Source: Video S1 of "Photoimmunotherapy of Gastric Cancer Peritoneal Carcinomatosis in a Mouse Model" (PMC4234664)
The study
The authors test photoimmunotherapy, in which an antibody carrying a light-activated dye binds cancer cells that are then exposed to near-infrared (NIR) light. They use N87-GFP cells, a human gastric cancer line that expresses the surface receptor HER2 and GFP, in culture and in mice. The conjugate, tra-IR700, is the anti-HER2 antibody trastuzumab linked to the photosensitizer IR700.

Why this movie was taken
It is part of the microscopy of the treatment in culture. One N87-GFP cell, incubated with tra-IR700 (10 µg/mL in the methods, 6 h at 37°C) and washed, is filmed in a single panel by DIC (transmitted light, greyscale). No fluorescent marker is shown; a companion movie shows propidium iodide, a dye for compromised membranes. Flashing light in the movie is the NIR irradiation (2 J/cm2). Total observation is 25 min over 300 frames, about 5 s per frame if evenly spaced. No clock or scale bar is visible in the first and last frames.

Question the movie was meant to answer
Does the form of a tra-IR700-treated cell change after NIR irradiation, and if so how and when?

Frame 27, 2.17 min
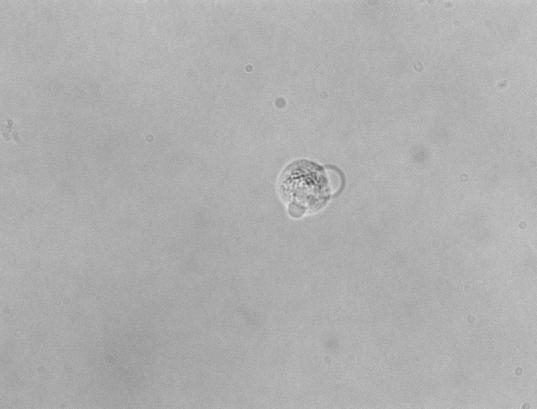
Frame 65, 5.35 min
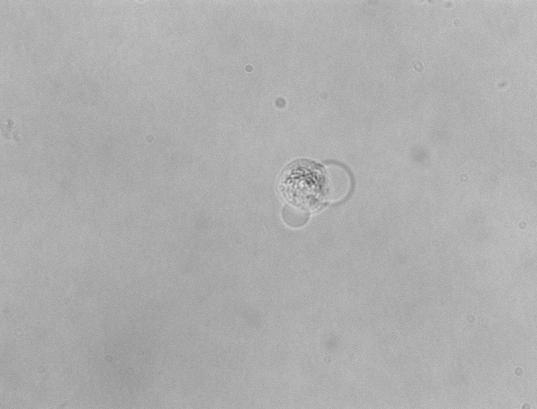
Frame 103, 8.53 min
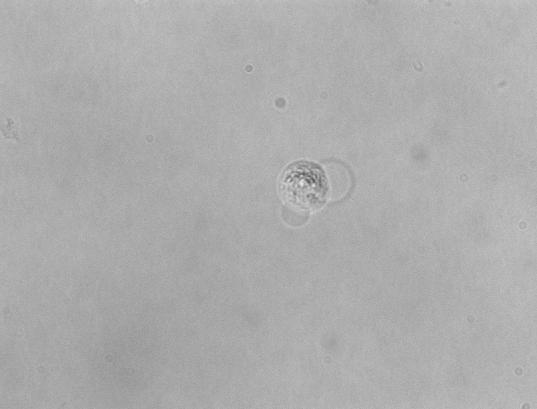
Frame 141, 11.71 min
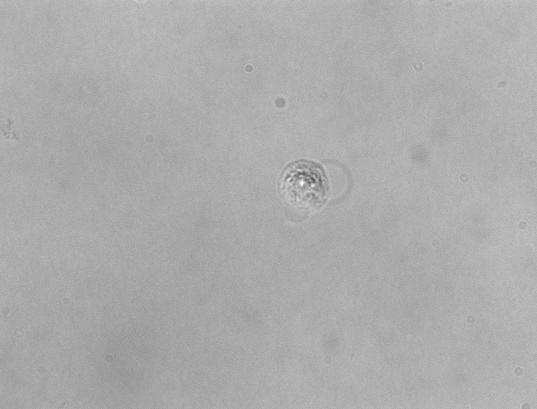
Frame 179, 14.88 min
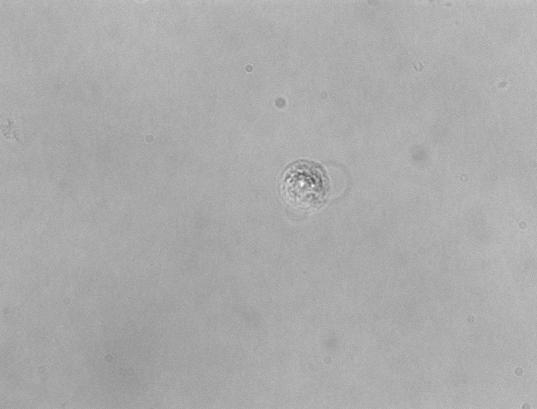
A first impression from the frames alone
A single abrupt yield event ends almost eight minutes of swelling. Seen: body and blebs are at their largest at 7.78 min. By 8.53 min the body and larger bleb are smaller and the bleb rims much fainter. Frame-by-frame notes place the drop within about 5 s, near 7.8 min, with debris unchanged. Known: a colloid-osmotic lesion lets small solutes and water in before large proteins get out, and a bilayer stretches only a few percent before it tears. Inference: the NIR damage makes small leaks, and the lethal opening is a later mechanical failure once membrane reserve is used up. A regulated late step, such as a pore-forming or membrane-rupture protein (NINJ1 is one candidate), could also give a delayed switch and has not been excluded. The delay may therefore depend on osmotic load and membrane reserve as well as on light dose.

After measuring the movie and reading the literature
Light-treated cancer cell swells, then bursts within seconds
After light treatment one cancer cell swells for nearly eight minutes and then shrinks abruptly between two pictures, and a second cell, filmed with a dye in the companion movie, suddenly spills a glowing cloud at a similar time.

What opens the membrane is not tested by either movie, and no cell was filmed with both shape and dye. The shape step is seen in 1 of 1 cell and the abrupt release in 1 of 1 other cell.

The first reader saw a swollen cell shrink suddenly near 7.8 min. The pixels agree. Between frames 94 and 95 the body and larger bleb move inward by about 1-1.7 px, after growth and with tracking noise near 0.1 px, and then relax further over half a minute. A step beats a gradual turn by 50-79 BIC units on three edges. The cell window is a 28-SD outlier at that frame while empty background and debris are quiet. Five of six debris spots stay within about 0.05 px; one moves 0.24 px. Opposite edges come in together, so focus and drift do not explain it.

Some measurements go against the reading. Both bleb rims were fading long before the step, and only the larger fades faster after it. The smaller bleb barely steps. The larger bleb alone had jumped earlier, at frame 22-23.

The companion PI movie is the strongest support. A faint PI signal rises over the cell from about frame 25 while three distant windows stay flat. At frame 102, about 8.4 min, fluorescence jumps and spreads as a cloud, distant rings peaking later. Nuclear staining then climbs for another 15 min. The cloud's light, packed back into the cell, would have made it about 20 times brighter than it was, so the light was made on release, most simply by PI meeting nucleic acid. I first read its slow spread as a sign of large RNA complexes, but the spread is uneven and the cloud drifts, so size remains open.

Together these fit a small leak first and a sudden large opening later. Passive tearing is the simplest reading. The nearest paper, on the same conjugate, showed that dextran prevents swelling and that GFP dilutes and is then lost at rupture (PMC5354669). NINJ1 can be activated by swelling (PMC10657445) and is not excluded.

The source paper reports swelling, blebs and extrusion in words, with before and after images, but no trace, rupture time or cloud in the passages read. Two cells are too few for a clock, and published rupture times vary. The swell-then-burst account is already in print. What is left is one cell's PI-positive cloud and the slow PI rise before it, which differs from the published report that ethidium homodimer stays out early.

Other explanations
1. NINJ1 or another regulated late step, about 0.25. For: swelling triggers NINJ1 oligomers and NINJ1-dependent permeabilisation (PMC10657445); Ninj1-deficient cells keep their balloons (PMC10987646). Against: those assays run for hours, here minutes; the authors of PMC5354669 cite killing at 4 C. Not excluded.
2. Focus or stage shift, <0.02. Against: debris, inward motion of opposite edges.
3. Cell alone tilts or moves in z, about 0.1. For: the body-bleb boundary changes appearance at frame 95 and no DIC step was seen in a second cell. Against: opposite edges contract together and stay contracted.
4. One bleb pops, <0.1. Against: both blebs persist as outlines to the end, and the body contracts too.
5. S2 cloud is GFP or dye bleed-through, about 0.1. Against: the cloud's excess light packed back into the cell would be about 150-170 grey levels per pixel; the maximum seen just before was 8 above floor. A lamp change is excluded by the delayed outward spread. No GFP-channel movie exists to test this directly.

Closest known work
PMC5354669 (opened): nearest. Same conjugate on 3T3-HER2 cells; swelling then bursting, GFP diluted then lost at rupture, swelling blocked by 50 mM dextran, about half of the diSPIM cells bursting and half still swelling at 15 min; rupture at a critical point proposed. Left as new here: frame-resolved step in one N87 cell, and in another cell a PI-positive cloud and a slow PI rise before it (they report ethidium homodimer, a larger dye, staying out early).
PMC5732807 (opened): 3D phase imaging; volume up to 30-41% before rupture, means of about 50-155 s after light in the regimens quoted. Differs: earlier rupture, other cells.
PMC13184561 (opened): death timing varies with cell line and, in two of three lines, cycle phase.
PMC3720895 (opened): electric pulses; swelling, rupture, abrupt shrinkage, blocked by sucrose. Different trigger.
PMC10657445, PMC10987646 (opened): NINJ1 and swelling; not photoimmunotherapy.
PMC10097772 (abstract opening only): red cells swell to a critical volume, contract and eject haemoglobin.
Ten searches of titles and abstracts found no report of a PI-positive cloud after photoimmunotherapy; that is weak evidence of absence.

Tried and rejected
Phase-correlation debris tracking failed on a library version, replaced by a gradient fit. Threshold crossing of outer edges failed, replaced by rim-peak tracking. The left rim tracker hops before about frame 50, so only later values are used. Exponential fits of rim fading (tau 41 and 16 frames) were dropped because fading began before the step. The isotropic spread estimate of 5-6 um2/s was downgraded after the anisotropic fit, and my first figure of over 200 grey levels for the packed cloud was corrected to 150-170. Hole size was not estimated: PI binding and pressure-driven flow are unknown. Bleb pop, focus shift and lamp change rejected.

